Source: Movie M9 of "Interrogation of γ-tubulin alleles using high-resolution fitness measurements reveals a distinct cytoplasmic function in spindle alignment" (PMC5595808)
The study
The authors compare budding yeast (Saccharomyces cerevisiae) carrying point mutations in γ-tubulin, using genetic interaction screens and live imaging of the mitotic spindle. Y362E replaces a tyrosine that can be phosphorylated with a negatively charged residue meant to mimic phosphorylation.

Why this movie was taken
It is one of four movies (M6-M9) cited for single γtub-Y362E cells before anaphase; M2-M5 are the wild-type counterparts. The bright spots are spindle pole bodies labelled with Spc42-Cerulean, one at each end of the spindle; microtubules are not labelled. Spinning-disk Z-stacks were taken every 10 s for ten minutes at 25 °C; the printed clock runs from 10 s to 610 s. The red and green circles appear to be the tracked poles and the magenta line the hand-drawn bud neck; the movie has no legend, so this, and whether circle colour means old or new pole, is unsure. No scale bar.

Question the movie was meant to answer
How do the two spindle poles move, and how is the spindle placed and oriented relative to the bud neck over time?

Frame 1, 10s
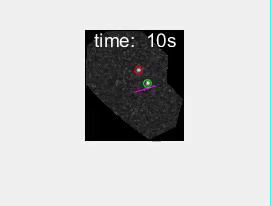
The two spots are spindle pole bodies, the yeast microtubule-organizing centres, which are embedded in a nuclear envelope that stays intact through mitosis. Spc42-Cerulean marks their core. γ-tubulin complexes on the nuclear face nucleate the spindle microtubules that hold the poles apart, and those on the cytoplasmic face nucleate astral microtubules reaching the cortex. In wild-type yeast, Kar9 links astral plus ends through Bim1 to the myosin Myo2, which pulls them along actin toward the bud; dynein later pulls the nucleus into the neck. The spindle must lie near the neck and along the mother-bud axis before anaphase so that each cell receives a chromosome set. The experiment asks whether Y362E, a mimic of phosphorylated γ-tubulin, changes this positioning; microtubules are unlabelled, so their forces can only be inferred from pole motion.

This cell already has a short bipolar spindle, with resolved poles separated by less than the length of the drawn neck line. Both poles lie on the same side of the neck, probably in the mother, since that compartment looks larger. One pole sits almost at the neck and the other points away, about 20° from perpendicular to it in projection. The spindle therefore begins well placed and fairly well aligned, but one frame cannot show whether it is stably held there.

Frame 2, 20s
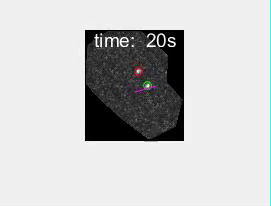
The spindle moves slightly toward the bud as a unit. Both poles shift the same way, and the leading pole roughly halves its distance to the neck, so that it now almost touches the drawn line without crossing it. The trailing pole follows by a little less. Pole separation and the angle of about 20° barely change, so the spindle has been translated rather than turned or clearly elongated, and this is not anaphase.

A bud-directed pull on astral microtubules from the leading pole, transmitted through the stiff spindle to the other, would explain this. Kar9-Myo2 transport, microtubule shortening at the bud cortex or neck, or an early dynein pull could each supply it, as could a push from the mother cortex behind; without labelled microtubules these cannot be told apart. The step is small, and slight drift of the cell against a fixed neck line could contribute, so one interval does not yet show sustained movement or a Y362E effect.

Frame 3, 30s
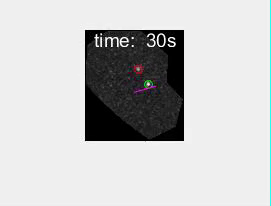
The spindle backs away from the bud, reversing the previous step, so that approach was not the start of sustained entry into the neck. Both poles retreat into the probable mother cell: the neck-proximal pole moves slightly off the drawn neck line, and the distal pole withdraws about twice as far. Pole separation therefore grows by a few percent, too little to distinguish from localisation error or spindle tilt and no sign of anaphase. The angle stays near 20°, so the spindle again mostly translates.

The larger shift of the distal pole would fit a pull on its astral microtubules from the mother cortex, by dynein or by shortening of attached plus ends. Release of a bud-directed pull, or astral microtubules growing against the bud cortex or neck and pushing the spindle back, could also contribute. Such back-and-forth motion is known in wild-type preanaphase spindles, so a single reversal cannot be credited to Y362E, and slight cell drift remains possible.

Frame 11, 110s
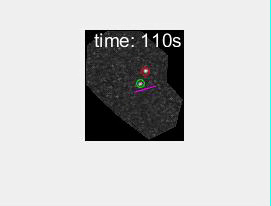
The spindle loses its steady orientation and swivels in place beside the neck. Between 40 and 50 s its tilt jumps from about 20° to nearly 40°: the neck-proximal pole backs into the probable mother and slides along the neck, while the distal pole shifts the opposite way. From 60 s the proximal pole returns toward the neck and sweeps along it to the other side, and the distal pole again moves oppositely. The spindle is almost perpendicular to the neck at 90 s and ends about 38° off axis on the other side, a reversal of some 75° in 60 s, most of it after 70 s.

Because the poles move in opposite lateral directions, cell drift cannot explain this. It implies a torque, probably from astral microtubules of one or both poles being pulled sideways at the cortex or neck, or pushing against it; Kar9-Myo2 or dynein could contribute. In other work, the metaphase spindle behaves as a fairly rigid rod that can turn by up to 90° as it aligns (PMC5584168), so a swing this large is not abnormal in itself.

Pole separation falls by about a quarter in projection, through tilt out of plane, true shortening or both, so anaphase has not begun. The spindle stays near the neck but its alignment is not held; one cell cannot tie this to Y362E.

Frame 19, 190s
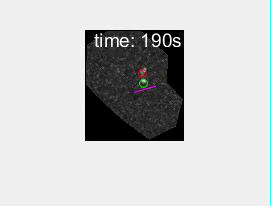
The spindle recovers its orientation: the sideways swing proves transient, and the spindle turns back toward the mother-bud axis. Most of the correction comes within about 30 s, as the neck-proximal pole slides back along the neck toward its middle while the distal pole hardly moves sideways. The tilt falls from about 38° to roughly 10-20° on the same side and stays there to 190 s, without crossing perpendicular.

Movement led by the proximal pole suggests that force acts mainly on its astral microtubules. A sideways pull or push probably ended, or a bud-directed pull through the neck (Kar9-Myo2 or dynein) took over.

Alignment returns without nuclear entry into the bud: after 160 s the proximal pole backs away from about a fifth to just over a third of the neck-line length. Pole separation recovers briefly by 130 s, then drops to about half the neck-line length by 190 s. Tilt out of plane or shortening could explain this, and anaphase has not begun. From about 120 s the tracking circles fit the spots of the next frame better than their own, so the overlay runs about one frame ahead and the Spc42 spots are the safer guide.

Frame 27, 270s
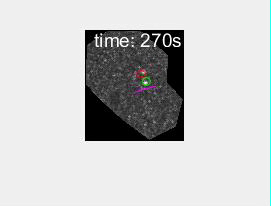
The spindle keeps its place beside the neck but rocks repeatedly and sharply through the mother-bud axis. Between 200 and 210 s it swings some 40°, from about 10° off on the earlier side to just over 30° off on the other. It eases back to about 13-20° by 220-240 s, turns roughly 30° to about 13° on the first side at 250 s, and lies within 5° of perpendicular at 260-270 s. The distal spot is dim at 200-210 s, but the circles drawn one frame earlier mark the same positions, so both fast turns are probably real.

This time the distal pole makes most of each swing, while the proximal pole shifts less along the neck and stays between a fifth and a third of the neck-line length away. Such pivoting suggests that astral microtubules keep the proximal pole near the neck, while changing pulls or pushes at the mother cortex, perhaps involving dynein, move the distal one. Passive nuclear rotation could also contribute.

Pole separation fluctuates around half the neck-line length without sustained growth, so the spindle remains preanaphase. A spindle that projects this short may be tilted out of plane, which exaggerates apparent turns. Nothing here is specific to Y362E.

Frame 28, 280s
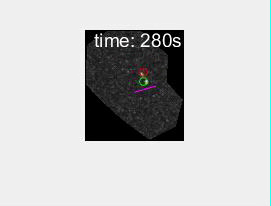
The spindle rocks again, turning about 20° in these 10 s, from nearly perpendicular to roughly 18° off the mother-bud axis. The distal pole moves along the neck one way and slightly toward it, while the proximal pole shifts less, in the opposite direction. The Spc42 spots and the circles drawn a frame earlier agree on this position; the circles drawn at 280 s do not, because the overlay runs ahead.

The opposite pole shifts rule out simple drift. A brief pull or push on the distal pole's astral microtubules, or passive nuclear rotation, would fit.

The proximal pole lies about a third of the neck-line length from the neck, marginally farther than before, so no bud-directed pull is winning. Pole separation falls to about two-fifths of the neck-line length. A spindle that short in projection is probably tilted well out of plane, although shortening is possible, so small sideways pole shifts give large apparent turns. Either way, the spindle is not elongating, and nothing here is specific to Y362E.

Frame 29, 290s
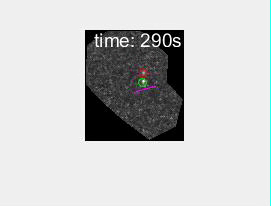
The spindle swings straight back through the mother-bud axis while keeping its distance from the neck. By the Spc42 spots, the proximal pole slides along the neck while the distal pole shifts the opposite way. This turns the spindle by about 30°, from roughly 18° off perpendicular on one side to about 13° on the other. The circles drawn a frame earlier place the poles in the same positions, so the turn is probably real rather than a tracking error.

Opposite pole shifts rule out simple drift and fit a brief sideways pull or push on astral microtubules of one or both poles, or passive nuclear rotation. The reversal within 10 s shows that no single pull is holding the orientation. It looks large partly because the spindle is so short in projection.

The proximal pole remains about a third of the neck-line length away and pole separation stays near two-fifths, so there is neither net movement toward the bud nor anaphase elongation.

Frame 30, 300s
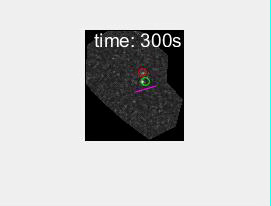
The spindle pauses: it keeps its place and orientation on the probable mother side of the neck, with no clear turn over these 10 s. By the Spc42 spots, the distal pole hardly moves and the proximal pole shifts only slightly along the neck, leaving the spindle about 15-20° off the mother-bud axis on the same side as at 290 s. The circles drawn at 300 s suggest a turn to nearly perpendicular, but they have been running a frame ahead of the spots, so they say nothing reliable about this moment.

The proximal pole remains roughly a third of the neck-line length from the neck, and pole separation is unchanged. No net pull is drawing the nucleus into the bud and the spindle is not elongating. Weak or balanced astral microtubule forces would explain this pause, but so would little force at all; it says nothing specific about Y362E.

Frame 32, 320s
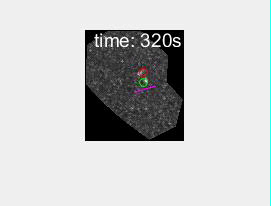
The spindle swivels through the mother-bud axis, ending the pause. By the Spc42 spots, it turns from about 15-20° off axis to about 20-27° off on the other side, some 40-45° in 20 s. The proximal pole slides along the neck first while the distal pole hardly moves; then the distal pole swings the opposite way as the proximal pole stays put.

This sequence fits a brief sideways pull or push on astral microtubules at the proximal pole, then one at the distal pole, possibly through Kar9-Myo2 or dynein. Passive nuclear rotation remains possible.

The proximal pole stays about a third of the neck-line length away. Separation rises slightly but within earlier fluctuations and is still only just over two-fifths of the neck-line length, so neither bud entry nor anaphase has begun. As before, out-of-plane tilt of so short a projection would exaggerate the turn.

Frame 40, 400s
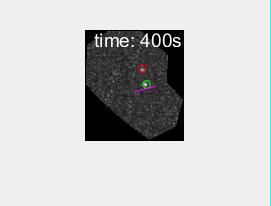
The spindle snaps back onto the mother-bud axis and then holds there, its steadiest alignment for several minutes. By the Spc42 spots, the tilt falls from about 20-27° at 320 s to within about 10° of perpendicular by 340 s and stays there.

As it aligns, the poles move apart along the axis. Separation rises from just over two-fifths of the neck-line length at 320 s to three-fifths by 350 s and about three-quarters by 380-390 s, then dips to about two-thirds at 400 s. The proximal pole advances to about an eighth of the neck-line length from the neck at 380-390 s, then backs off to a fifth; the distal pole retreats by a smaller amount. The spindle's midpoint hardly moves, so this is not the nucleus being pulled into the bud.

A spindle swinging back into plane, perhaps as opposing astral microtubule pulls straighten it, is the likelier explanation. Real lengthening by spindle motors is possible, but wild-type preanaphase spindles are reported to grow at only about 0.15 nm/s (PMC7895971), far too slowly. The return to near its starting length argues against anaphase. Both poles remain in the probable mother, and nothing here singles out Y362E.

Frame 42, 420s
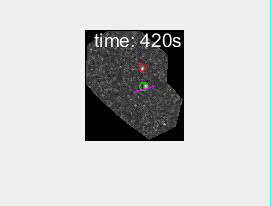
The spindle stays aligned with the mother-bud axis while its two poles move slightly apart. Between 400 and 410 s the distal pole backs a little farther into the probable mother. The proximal pole returns from about a fifth to roughly an eighth of the neck-line length from the neck by 420 s, where it had been at 380-390 s. Separation therefore rises from about two-thirds to four-fifths of the neck-line length and holds there, with the tilt still within about 5° of perpendicular.

Because both poles move outward, a bud-directed pull on the whole spindle cannot explain the change. Opposing astral pulls (Kar9-Myo2 or dynein toward the bud, dynein toward the mother cortex), some levelling back into the image plane or slight motor-driven lengthening could, and each step is only slightly larger than localisation error. Its stopping within 10-20 s argues against anaphase, whose elongation is normally sustained. Neither pole has entered the bud, and nothing here is specific to Y362E.

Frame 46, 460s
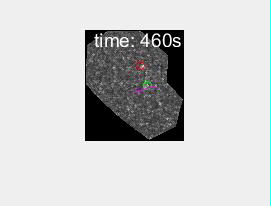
The spindle tips briefly, bringing its proximal pole to the neck without lasting bud entry, and then realigns. By the Spc42 spots, this pole slides along the neck and toward it, reaching the drawn neck line to within localisation error at 440 s as the tilt rises to about 20°. By 450-460 s it is back about a tenth of the neck-line length away, and the tilt has returned to about 5-8°. The proximal spot is dim at 440 s, but the circle drawn one frame earlier marks the same place.

A short sideways and bud-directed pull on the proximal pole's astral microtubules, followed by its release, would explain this; Kar9-Myo2 or dynein could supply it.

The distal pole ends slightly farther into the probable mother, by less than a tenth of the neck-line length, and separation ends near 85-90% of that length, slightly above its earlier plateau. Opposing astral pulls, slow motor-driven lengthening or further levelling into the image plane could account for this, but the gain is near localisation error. This is not yet the rapid, sustained elongation of anaphase, nor evidence of a Y362E effect.

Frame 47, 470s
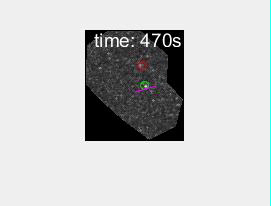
The spindle lengthens slightly along the mother-bud axis without turning or entering the bud. The Spc42 spots separate from about nine-tenths of the drawn neck-line length to about 95%, the widest projected separation so far. The distal pole makes the move, backing a little farther into the probable mother, while the proximal pole stays about an eighth of the neck-line length from the neck. Tilt stays within about 5° of perpendicular.

A pull on the distal pole's astral microtubules from the mother cortex, with the proximal pole held near the neck, could separate the poles in this way if the spindle levels into the image plane or yields slightly. Outward sliding of spindle microtubules by kinesin-5 motors (Cin8, Kip1) is another possibility. The step is close to localisation error, especially as the distal spot is faint. It does, however, extend the slow gain since 400 s, so real lengthening is now somewhat more plausible. Anaphase onset would need sustained growth, and nothing yet points to Y362E.

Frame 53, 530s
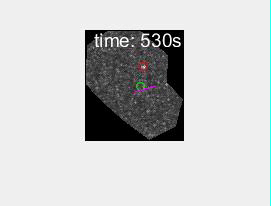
The spindle stops lengthening and stays beside the neck, so the widest separation at 470 s was not anaphase onset. The Spc42 spots stay about 85-90% of the neck-line length apart, slightly closer than at 470 s, and end the readable stretch near 83% at 520 s. The proximal pole stays about a seventh to a fifth of that length from the neck, and the distal pole edges slightly back toward the neck by 520-530 s. This weakens the 470 s case for slow motor-driven lengthening; tilt or localisation error explains that small gain at least as well.

The spindle remains within about 7° of perpendicular to 500 s, then leans about 10-15° by 510-520 s. By 530 s the proximal spot is too faint to locate, probably through bleaching or noise, so the final tilt is unverified. The circle at 530 s does not settle it, because the overlay now runs about two frames ahead of the spots.

Balanced outward and inward spindle motor forces, together with weak or opposing astral pulls, could hold this preanaphase state. Neither bud entry nor a Y362E-specific effect is evident.

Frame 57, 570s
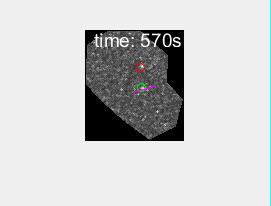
The spindle holds its place beside the neck with a modest, persistent lean, and its proximal pole creeps toward the bud without entering it. The proximal Spc42 spot, visible again from 540 s, stays about 18-20° off the mother-bud axis through 560 s and about 14° at 570 s. The slight lean seen at 510-520 s therefore now looks real.

The proximal pole moves from about a sixth of the neck-line length away to within a tenth, while the distal pole hardly shifts. Weak bud-directed astral pulling could do this. The advance is uneven and ends in a noisy frame, but the circle drawn two frames earlier, matching the overlay's lead, marks a similar final position.

Separation fluctuates between about 87% and 96% of the neck-line length, again reaching roughly the widest spacing seen at 470 s without exceeding it clearly or sustaining it. The spindle thus remains preanaphase, probably under nearly balanced forces, and nothing is attributable to Y362E.

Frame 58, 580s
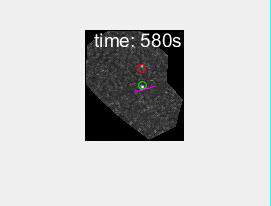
The spindle does not visibly turn, and its proximal pole stays just outside the bud. In this clearer frame, the proximal Spc42 spot lies about a seventh of the neck-line length from the neck, compared with less than a tenth before, while the distal pole is essentially still. The creep toward the bud noted to 570 s has therefore been partly undone rather than continued, although the step is close to localisation error.

The lean remains about 15° on the same side. Separation falls by only about 5%, within earlier fluctuations, so there is no anaphase elongation. The shorter spacing of the circles, which run ahead of the spots, is not evidence that the spindle has shortened by this frame.

Any weak bud-directed pull on the proximal pole's astral microtubules is probably balanced or intermittent rather than drawing the nucleus into the neck. Nothing here distinguishes Y362E from wild type.

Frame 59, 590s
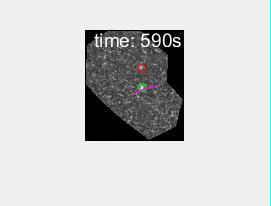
The spindle shows, at most, a small shift toward the bud as a unit, without turning or lengthening. The proximal Spc42 spot moves from about a seventh to roughly a tenth of the neck-line length from the neck. The distal pole follows by a similar small amount, so separation stays within a few percent of its 580 s value and the lean remains about 10-15° on the same side.

Both poles moving together would fit a weak bud-directed pull on the proximal pole's astral microtubules, or a push from the mother cortex. However, the step is near localisation error in this noisy frame and could be cell drift. Similar small advances have come and gone, so the spindle still looks preanaphase and held just outside the bud by roughly balanced forces, with nothing specific to Y362E.

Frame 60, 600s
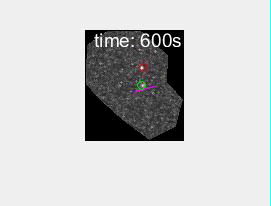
The spindle does not follow through on its small move toward the bud. Its proximal pole slips back into the probable mother, from about a tenth to almost a fifth of the neck-line length from the neck, while the distal pole shifts slightly the other way, toward the neck. This is not the whole-spindle retreat expected if the nucleus or cell had simply shifted back.

Because the poles approach each other, projected separation falls from roughly 90% to 75-80% of the neck-line length, below its range since 410 s. A bud-directed pull on the proximal pole's astral microtubules may have lapsed, letting the spindle tilt out of plane or shorten slightly. The proximal spot lies close to the neck line in the noisy 590 s frame, so localisation error could add to the step, but the circles drawn two frames earlier show the same approach.

The lean stays about 12-14°. Ten minutes in, the spindle remains preanaphase just outside the bud, and this step says nothing specific about Y362E.

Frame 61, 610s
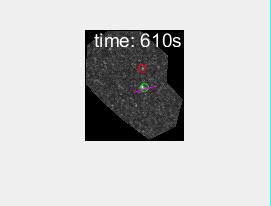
The spindle ends the movie much as it began: short, close to the neck and still preanaphase. In this last step both Spc42 spots shift toward the bud, the proximal pole more, from almost a fifth to roughly a tenth of the neck-line length from the neck. Separation rises slightly to just over four-fifths of that length, a little above its starting value of about seven-tenths, and the lean is about 15°. A weak bud-directed astral pull on the proximal pole could produce this, with some levelling of the spindle into the image plane, but cell drift or localisation error could contribute. The retreat at 600 s did not persist, so it need not mean that a pull had lapsed.

Over ten minutes, large early swivels gave way after about 330 s to steadier alignment, without bud entry or sustained elongation. Changing astral forces that later became better balanced would fit, and so would a spindle that stood more out of plane early on. One cell cannot tie this pattern to Y362E; that needs comparison with wild-type cells.

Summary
In budding yeast, spindle poles embedded in the nuclear envelope nucleate spindle microtubules, which hold the poles apart, and astral microtubules, which Kar9-Myo2 and dynein pull on to place the spindle at the bud neck. Only the poles are labelled here, so these forces are inferred. The spindle starts short, just on the probable mother side of the neck and about 20° off the mother-bud axis. It tips to nearly 40° at 50 s, swings about 75° to the other side by 110 s, recovers to 10-20° by 140 s, and then rocks sharply through the axis from 200 to 330 s, with turns of 20-40° in 10 s. Projected pole separation meanwhile falls from 70-85% to about 40% of the drawn neck-line length. From 320 to 390 s the spindle realigns and its projected separation rises to about 75%. It then stays within about 20° of the axis, reaching its widest spacing, about 95%, at 470 s and again at 570 s, and ending near 84%. The proximal pole touches the neck line at about 440 s, but neither pole clearly enters the bud, and no sustained anaphase elongation occurs.

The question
The movie answers the question partly. For this cell, the placement is clear: the same pole faces the neck throughout, and the spindle stays close to it on the probable mother side (10, 270, 400 and 610 s). Orientation varies strongly at first, especially at 40-110 s, 200-250 s and 270-330 s, then is largely held from 340 s, apart from a brief tip at 440 s. The poles sometimes move together (20 s), but often one swings while the other moves less (110-140, 200-250 s). The overlay circles match the spots until 110 s, then run one frame ahead, and two from about 470 s; allowing for this, circles and spots agree to within a few degrees on the fast turns. Depth is lost in projection. One cell cannot show what Y362E changes, and the wild-type movies also show swinging or wandering spindles (M2 turns through large angles about a neck-length from the neck; M4 backs away and returns), so such motion is not by itself a mutant trait.

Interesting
First, the spindle swivels most while its projected separation is short, and steadies when it is wide. If its true length were constant, the shortest projection would mean a tilt of about 65° out of plane, so much of the early swivelling could be a steep spindle seen from above, and the apparent alignment then is alignment in projection only. The doubling of separation is much faster than the growth of 0.15 nm/s reported for wild-type preanaphase spindles (PMC7895971), which favours levelling. The association is moderately sure and its cause is not; pole positions in three dimensions from the existing Z-stacks would test it.

Second, the pole leading the rotation changes: the proximal pole leads the recovery after 110 s, while the distal pole makes most of the swings from 200 to 250 s. Astral forces may act on each pole at different times. I am fairly sure of the movements and unsure of the forces; labelled microtubules in kar9Δ and dyn1Δ cells would separate the pathways.

Third, the proximal pole repeatedly nears the neck, then retreats (20-30, 380-400, 440-450, 570-580, 590-600 s). Bud-directed pulls may be brief or opposed. Confidence is low to moderate, since several steps approach localisation error; brighter poles, faster imaging and a neck marker would help.

